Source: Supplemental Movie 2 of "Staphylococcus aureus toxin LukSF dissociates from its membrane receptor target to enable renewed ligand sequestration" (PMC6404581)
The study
The authors use live and fixed cell fluorescence microscopy to study how the two components of a Staphylococcus aureus leukocidin, LukS and LukF, interact with the human C5a receptor (hC5aR) and with each other at the cell membrane.

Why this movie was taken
It follows live human HEK cells expressing hC5aR fused to monomeric GFP (green). The cells were preincubated with modified LukS labelled with Alexa Fluor 594 (mS*, apparently the red channel; overlap with green looks yellow) and washed. Unlabelled modified LukF (mF, 600 nM) was then added; the on-screen text "Add mLukF" refers to this, and LukF itself is not visible. Imaging was TIRF, which excites mainly a layer about 100–130 nm deep next to the coverslip, at low laser power. It is a single merged view, recorded for about 13 min and displayed at 100x speed. No scale bar or clock is visible in the frames supplied. A red arrow is an annotation added by the authors. The very bright whitish area is not explained.

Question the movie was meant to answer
What, if anything, happens to the cells and to the receptor and LukS signals after LukF is added, where and when?

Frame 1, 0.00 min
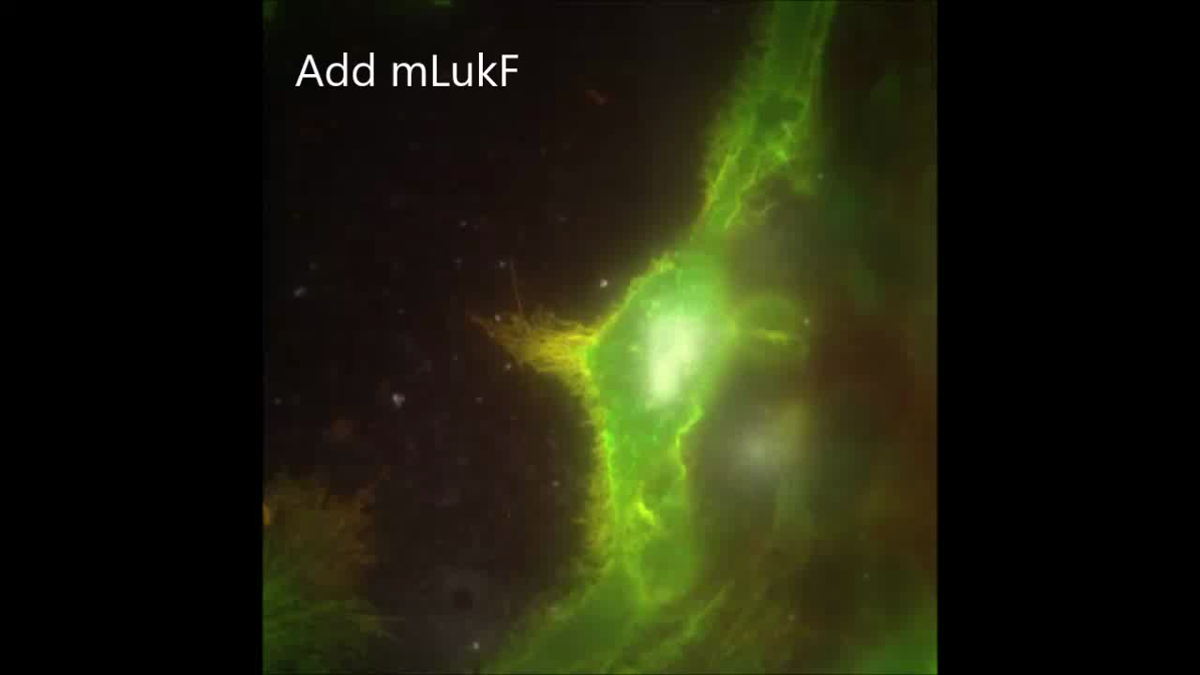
The HEK cell displays a human G-protein-coupled receptor, hC5aR, that the toxin uses as its docking site. The receptor normally senses complement fragment C5a on leukocytes; here its GFP tag reports where it sits. In other work, LukS binds the receptor first and then recruits LukF, and the two assemble into an octameric ring of alternating subunits that inserts a β-barrel pore. Preincubation and washing have left labelled LukS on the cells, so adding unlabelled LukF tests what the missing partner does to receptor, LukS and cell; LukF can be judged only by its effects.

At this starting point the cell is spread and attached, with long extensions and a dense fringe of fine filopodia or retraction fibres, and shows no obvious blebbing or rounding. Receptor fills the adherent footprint and outlines edges and membrane folds. LukS overlaps it most strongly along the fringe and in the fan-shaped protrusion at the cell's side, while receptor dominates over the cell body. Probably LukS reached exposed edges more easily than membrane pressed to the glass, and some body signal may be intracellular receptor. Overlap shows co-residence, consistent with binding, but not pore formation. The intense patch over the body remains unexplained, possibly light from thicker regions above.

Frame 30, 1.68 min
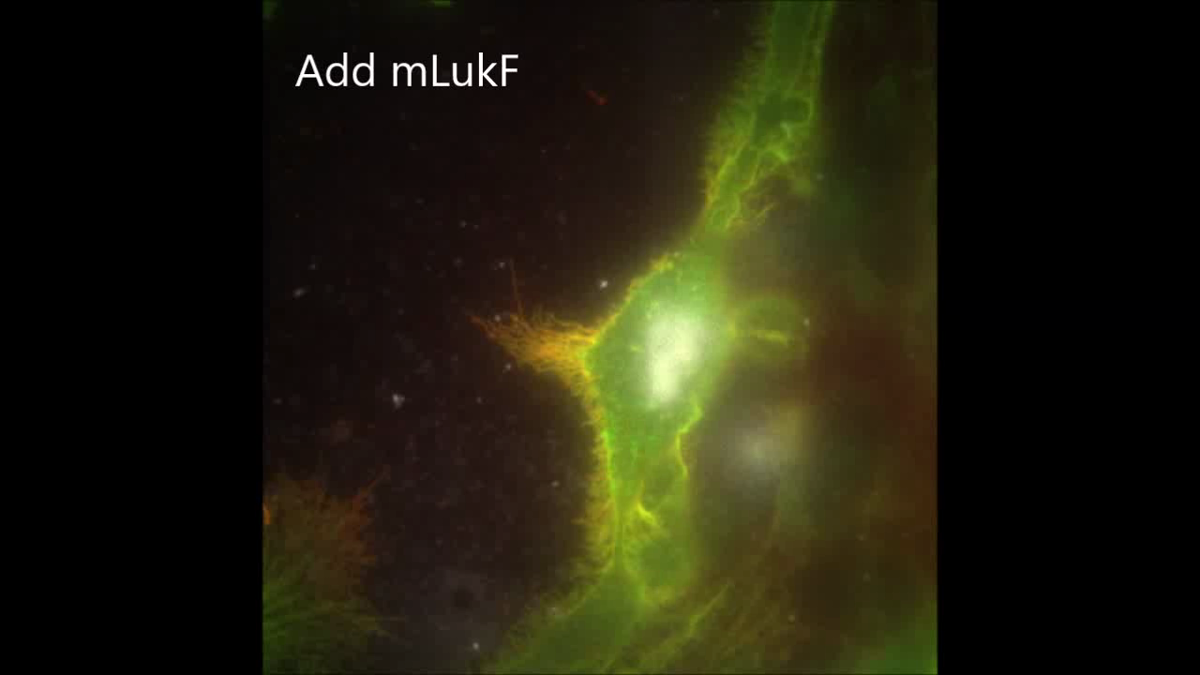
Receptor signal falls across the footprint and extensions, by about a tenth in the fan-shaped protrusion, while LukS signal there rises slightly, by about 6%. The balance therefore shifts toward LukS from both sides, in the neighbouring cell's filopodia as well. The receptor loss is steepest in the first minute and then slows, as bleaching usually does, and no step marks LukF's arrival. In the paper's companion movie of what appears to be this same cell, taking up LukS before any LukF, receptor signal falls at least as fast. Bleaching, or another process that does not need LukF, is therefore enough to explain this fall, though receptor separating from LukS cannot be excluded.

The small LukS gain means that LukF has not stripped its partner from the membrane. After washing, it probably comes from LukS spreading from other parts of the cell into membrane near the glass, or from late binding of leftover LukS.

The cell remains spread, its filopodia or retraction fibres persist, and no bleb appears. Subunits may already be assembling, but there is no visible sign yet of swelling or membrane failure.

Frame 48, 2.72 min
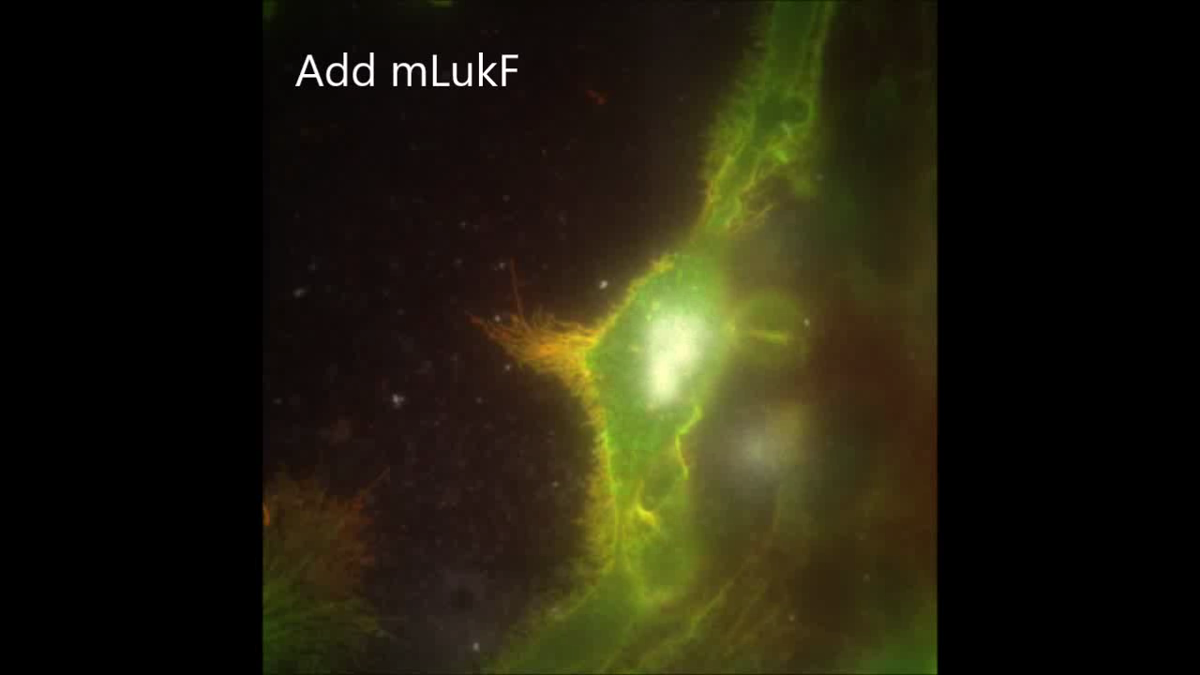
The cell is still holding its shape and its adhesion about a minute further on, so any LukS–LukF assembly under way has not yet become visible damage. The fan-shaped protrusion and marginal fringe keep their fine processes, the folds in the lower body stay in place, and no bleb or swelling appears.

Receptor signal keeps slipping slowly across the footprint and upper extension while LukS holds on the fringe, extending the earlier shift toward LukS. This smooth decline, shared with the neighbouring cell's processes, still fits GFP bleaching at least as well as receptor release. LukS remaining on the processes again argues against wholesale loss of toxin.

The patch over the cell body looks slightly brighter while the receptor around it fades, so it does not follow the same decline. It could reflect a change in the thicker cell above, but its source is unknown and it cannot be read as pore formation.

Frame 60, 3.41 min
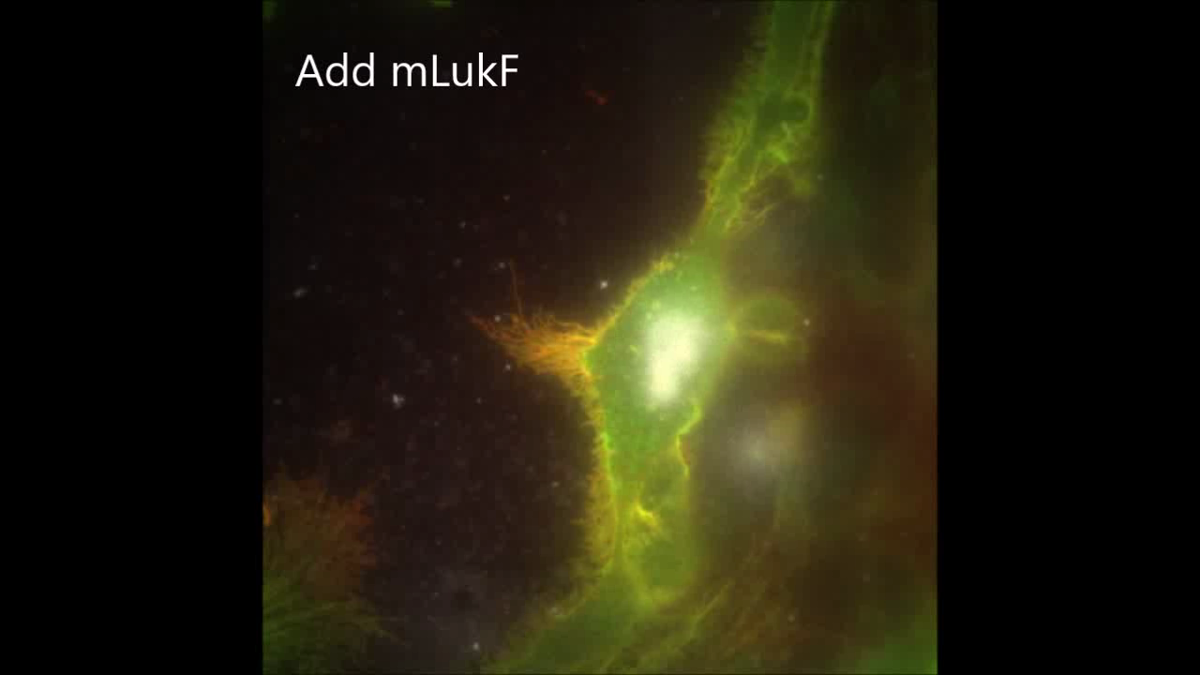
The cell is in much the same state 40 seconds later: still spread and anchored, with no visible bleb, swelling or rounding. The fine processes of the fan-shaped protrusion shift and bend slightly at their tips but stay attached, as flexible filopodia or retraction fibres do in a living cell, so this is not evidence of toxin damage. The folds in the lower body also hold their place.

LukS still marks the fan and fringe, while receptor signal drifts down only a little, without a step or a local hotspot of loss. That adds nothing to separate receptor release from bleaching. The patch over the body keeps brightening at about its earlier pace, and the part of its light that is neither receptor nor LukS is now about an eighth above its starting level. Its rise is therefore progressive and not a passing flicker. It may report a slow change in the thicker cell above the glass, but its source is unknown and it cannot be tied to the toxin.

If LukF is already pairing with LukS, the assemblies are probably still too few or incomplete to upset the cell's volume visibly, or the cell is compensating for early leakage; the frames cannot tell which.

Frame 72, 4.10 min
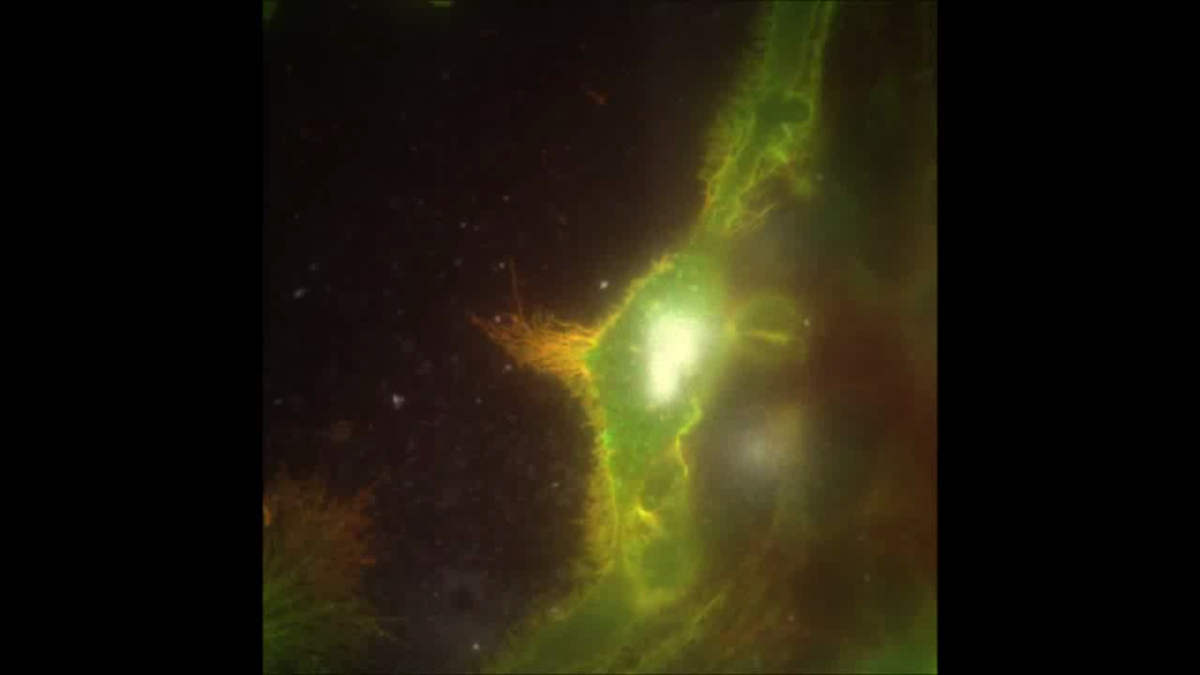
The cell is still holding its volume and its grip on the glass, so LukF exposure has produced no visible membrane failure over these 40 seconds. The fan-shaped protrusion keeps its long, thin process and its dense bundle of filopodia or retraction fibres, with only small movements at the tips, and no bleb, swelling or retraction appears at the margin.

LukS stays on these processes while receptor signal continues its slow, even decline over the footprint and extensions. The balance therefore moves slightly further toward LukS, without a sudden change or a local front. Because the neighbouring cell's fringe also stays intact and LukS-rich, bleaching of GFP remains a sufficient explanation, though gradual receptor release is still possible.

If LukS–LukF complexes are forming, they are probably doing so without yet overwhelming the cell's ion and volume control. Persistent LukS shows that toxin remains on the cell, but not whether it has assembled into open pores.

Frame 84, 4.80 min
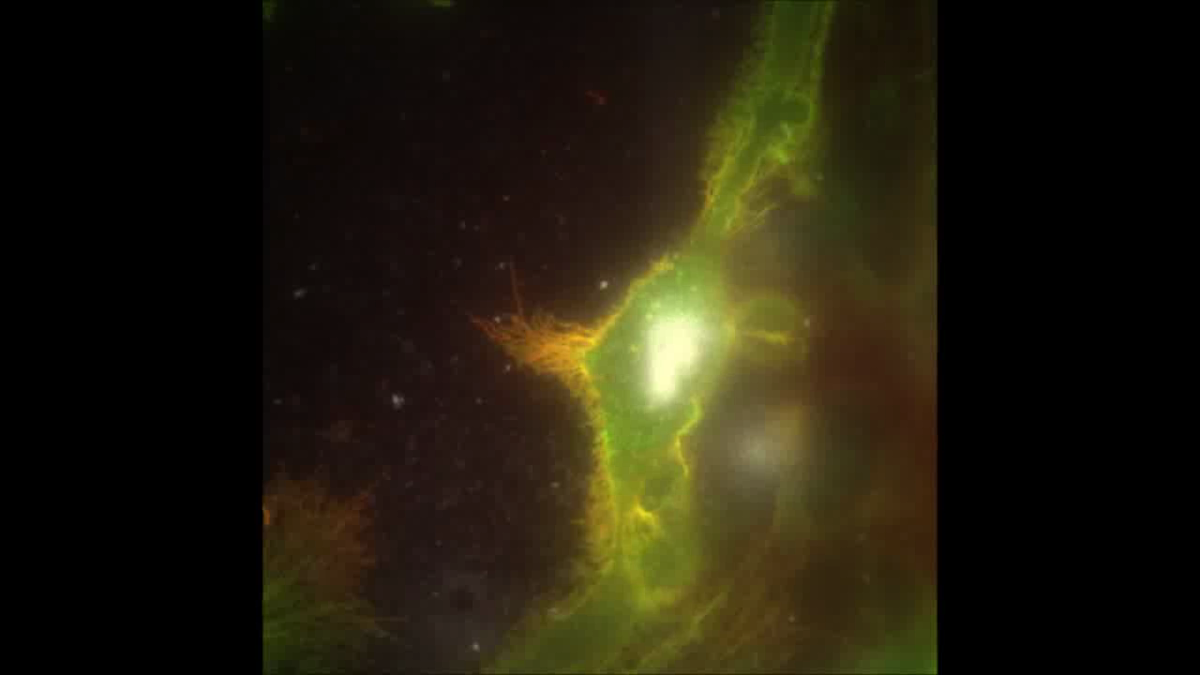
The cell stays attached and keeps its shape over this interval, so nearly five minutes into the movie it still shows no blebbing, swelling or rounding. The rounded, fold-bordered areas in its lower body neither enlarge nor detach, which argues that they are stable contours of the adherent membrane and not growing blebs.

Receptor signal dims slightly further, by only 1–3%, and by similar amounts in the fan-shaped protrusion, fringe, lower body and upper extension, while LukS remains on the fan and margin. With no step or local front, this still does not separate GFP bleaching from slow receptor release, though its evenness fits bleaching well. Toxin assembly may be proceeding below what this view resolves, but intact shape does not rule out small ion leaks: visible swelling would probably require enough open pores to exceed the cell's pumping capacity.

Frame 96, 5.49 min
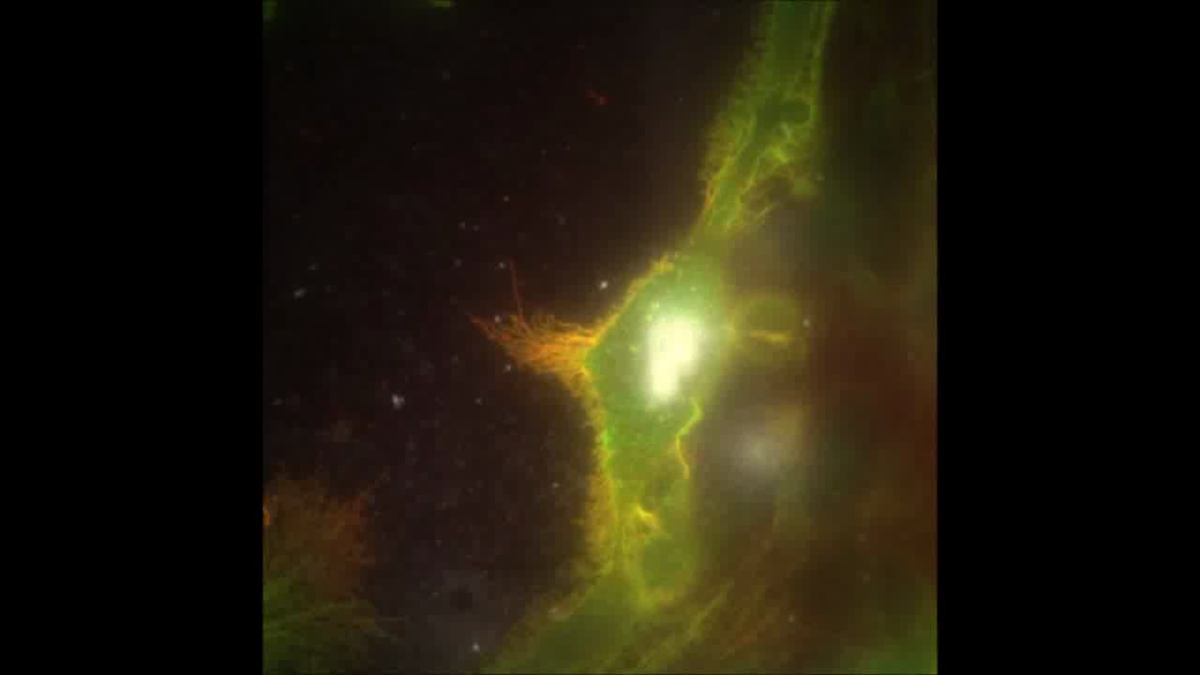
The cell body stays spread and anchored, with no bleb, swelling or rounding, so visible membrane failure has not begun. Receptor signal dims slowly and evenly while LukS holds on the fan-shaped protrusion, continuing the same drift.

A short stretch of margin just below the fan stands out more as its surroundings fade. Its row of receptor-rich beads was already there at the start, and was brighter then. It dips and recovers by about 5% between roughly 4.9 and 5.5 min, a change small enough to come partly from image compression. The beads are probably a fixed fold or a place where the edge is held close to the glass, where TIRF excites receptor more strongly. They carry less LukS relative to receptor than the nearby fringe, so LukS and receptor are not in a fixed ratio along this edge, but this was true from the beginning and is not a response to LukF.

The lower-body folds hold their shape, which again argues that any pores are too few or too well compensated to disturb the cell visibly.

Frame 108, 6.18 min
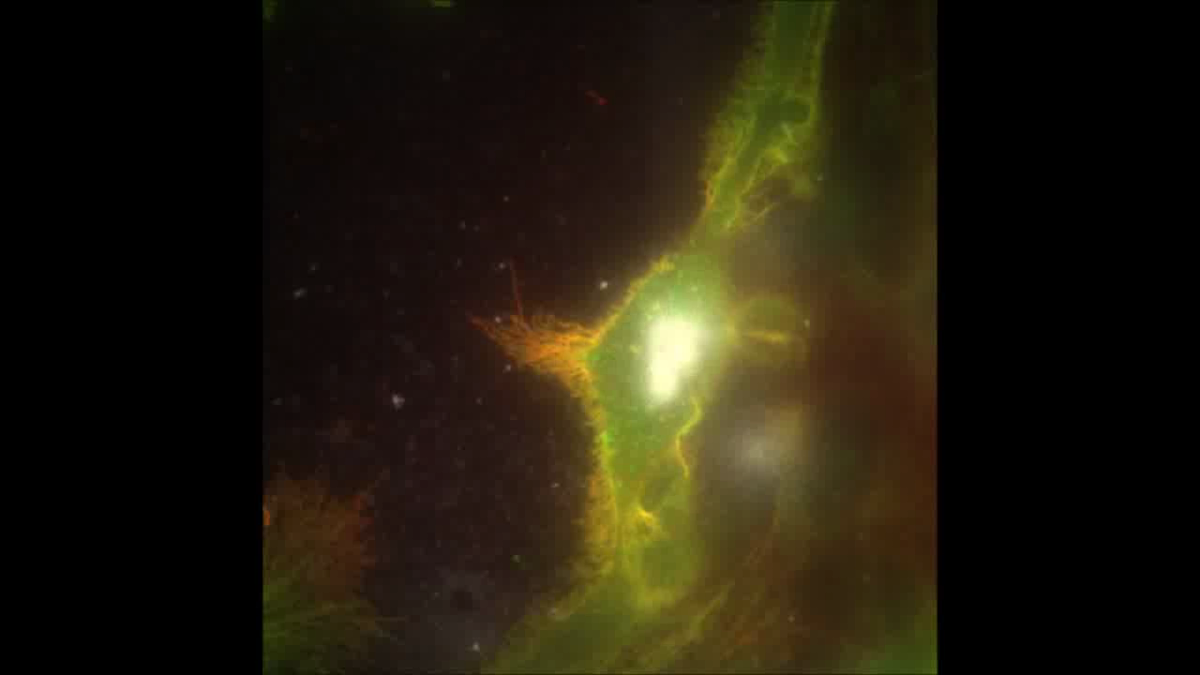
The cell still holds its volume and adhesion, and after six minutes no bleb, swelling or rounding is visible. The receptor-rich stretch of margin below the fan-shaped protrusion persists as a few small beads that neither spread along the edge nor bulge outward. This looks like a stable local fold, or a patch of closer contact with the glass, and not the start of membrane failure. LukS remains on the fan and fringe.

The one new feature is a small, faint spot that appears at 6.18 min on the glass just outside the lower fringe. It is still too faint to say how much receptor or LukS it carries. It could be a vesicle shed from a cell, or membrane left behind by a filopodium. If such spots accumulate and prove rich in receptor, they would suggest receptor leaving the cell apart from LukS, which bleaching cannot explain. Seen only in this last frame, it could equally be a passing particle, so it does not yet show a response to LukF.

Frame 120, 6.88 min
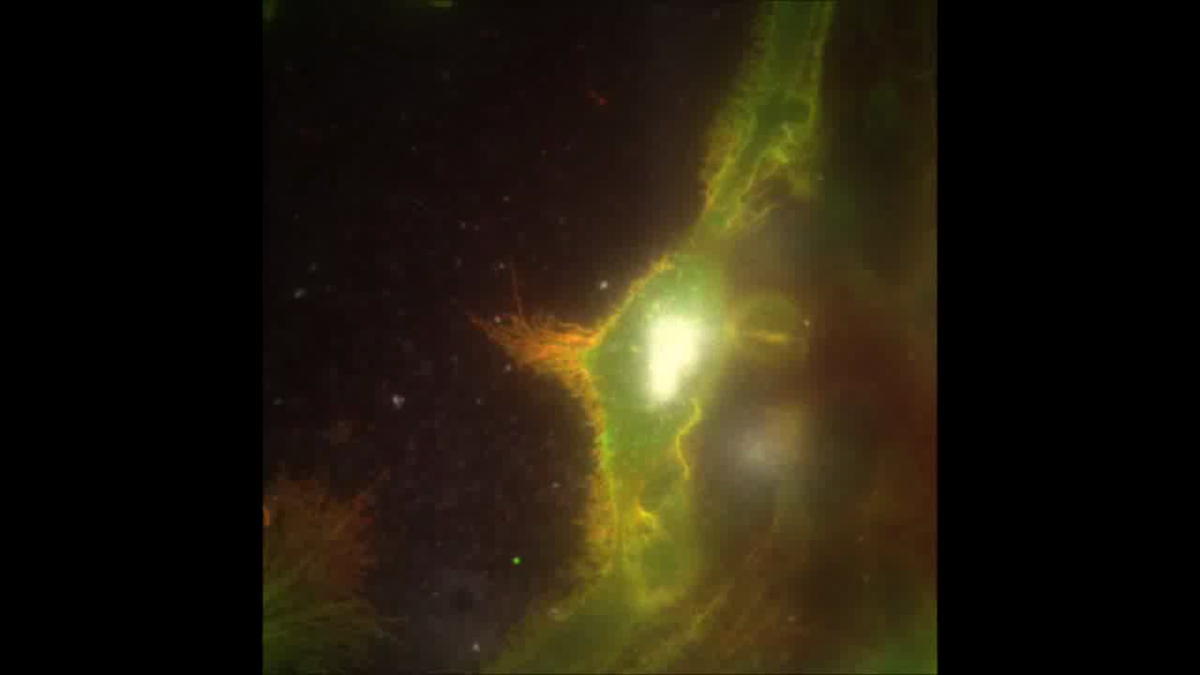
A receptor-bearing particle has settled on the glass beside the cell's lower fringe and stayed. It was faint at 6.18 min, became a compact bright point by 6.24 min, and then held its place and brightness through 6.88 min, so it is not a passing particle. Its quick brightening with no visible process reaching it fits a vesicle arriving from the medium and sticking close to the surface better than a remnant of a retracting filopodium.

The particle carries LukS signal too, about half as strong as its receptor signal, whereas the two are roughly equal on the nearby fringe. It is therefore probably membrane with receptor in excess of toxin, not receptor free of toxin. Its source was not seen, and a single particle cannot show that LukF drives receptor release.

The cell itself is essentially unchanged. The receptor beads below the fan-shaped protrusion persist, LukS remains on the fan and fringe, and no bleb or swelling appears, so any pores have not yet visibly overwhelmed volume control.

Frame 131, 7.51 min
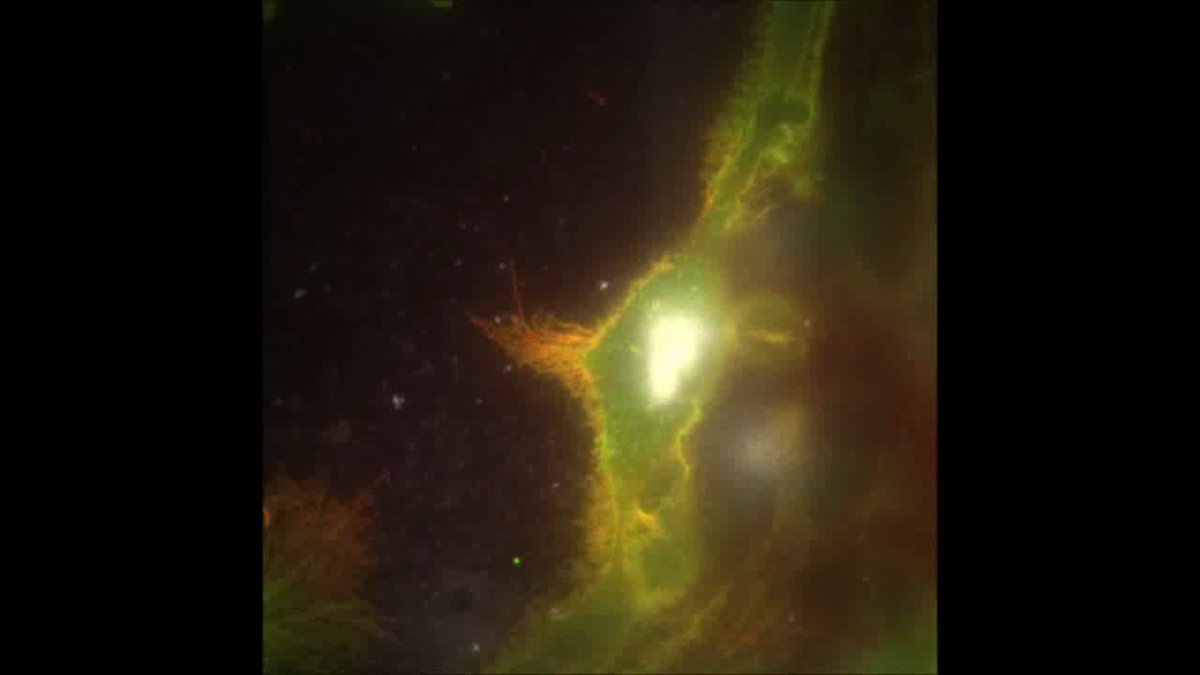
The cell is still keeping its volume and its grip on the glass at seven and a half minutes, so any LukS–LukF pores remain too few, too incomplete or too well compensated to show as swelling, blebbing or retraction. The fan-shaped protrusion keeps its LukS-rich processes, with only slight bending at the tips, and the folds in the lower body hold their place.

The receptor-bearing particle beside the lower fringe stays fixed and bright, and no similar particle joins it. This makes continuous, widespread shedding of receptor-rich vesicles unlikely so far, at least onto the glass in view, and leaves the particle as an isolated event. The receptor beads below the fan also persist, perhaps a little fainter, without spreading or bulging, which favours a stable fold or contact site over an advancing membrane response.

Receptor elsewhere shows little further loss, so the interval does not help separate release from bleaching.

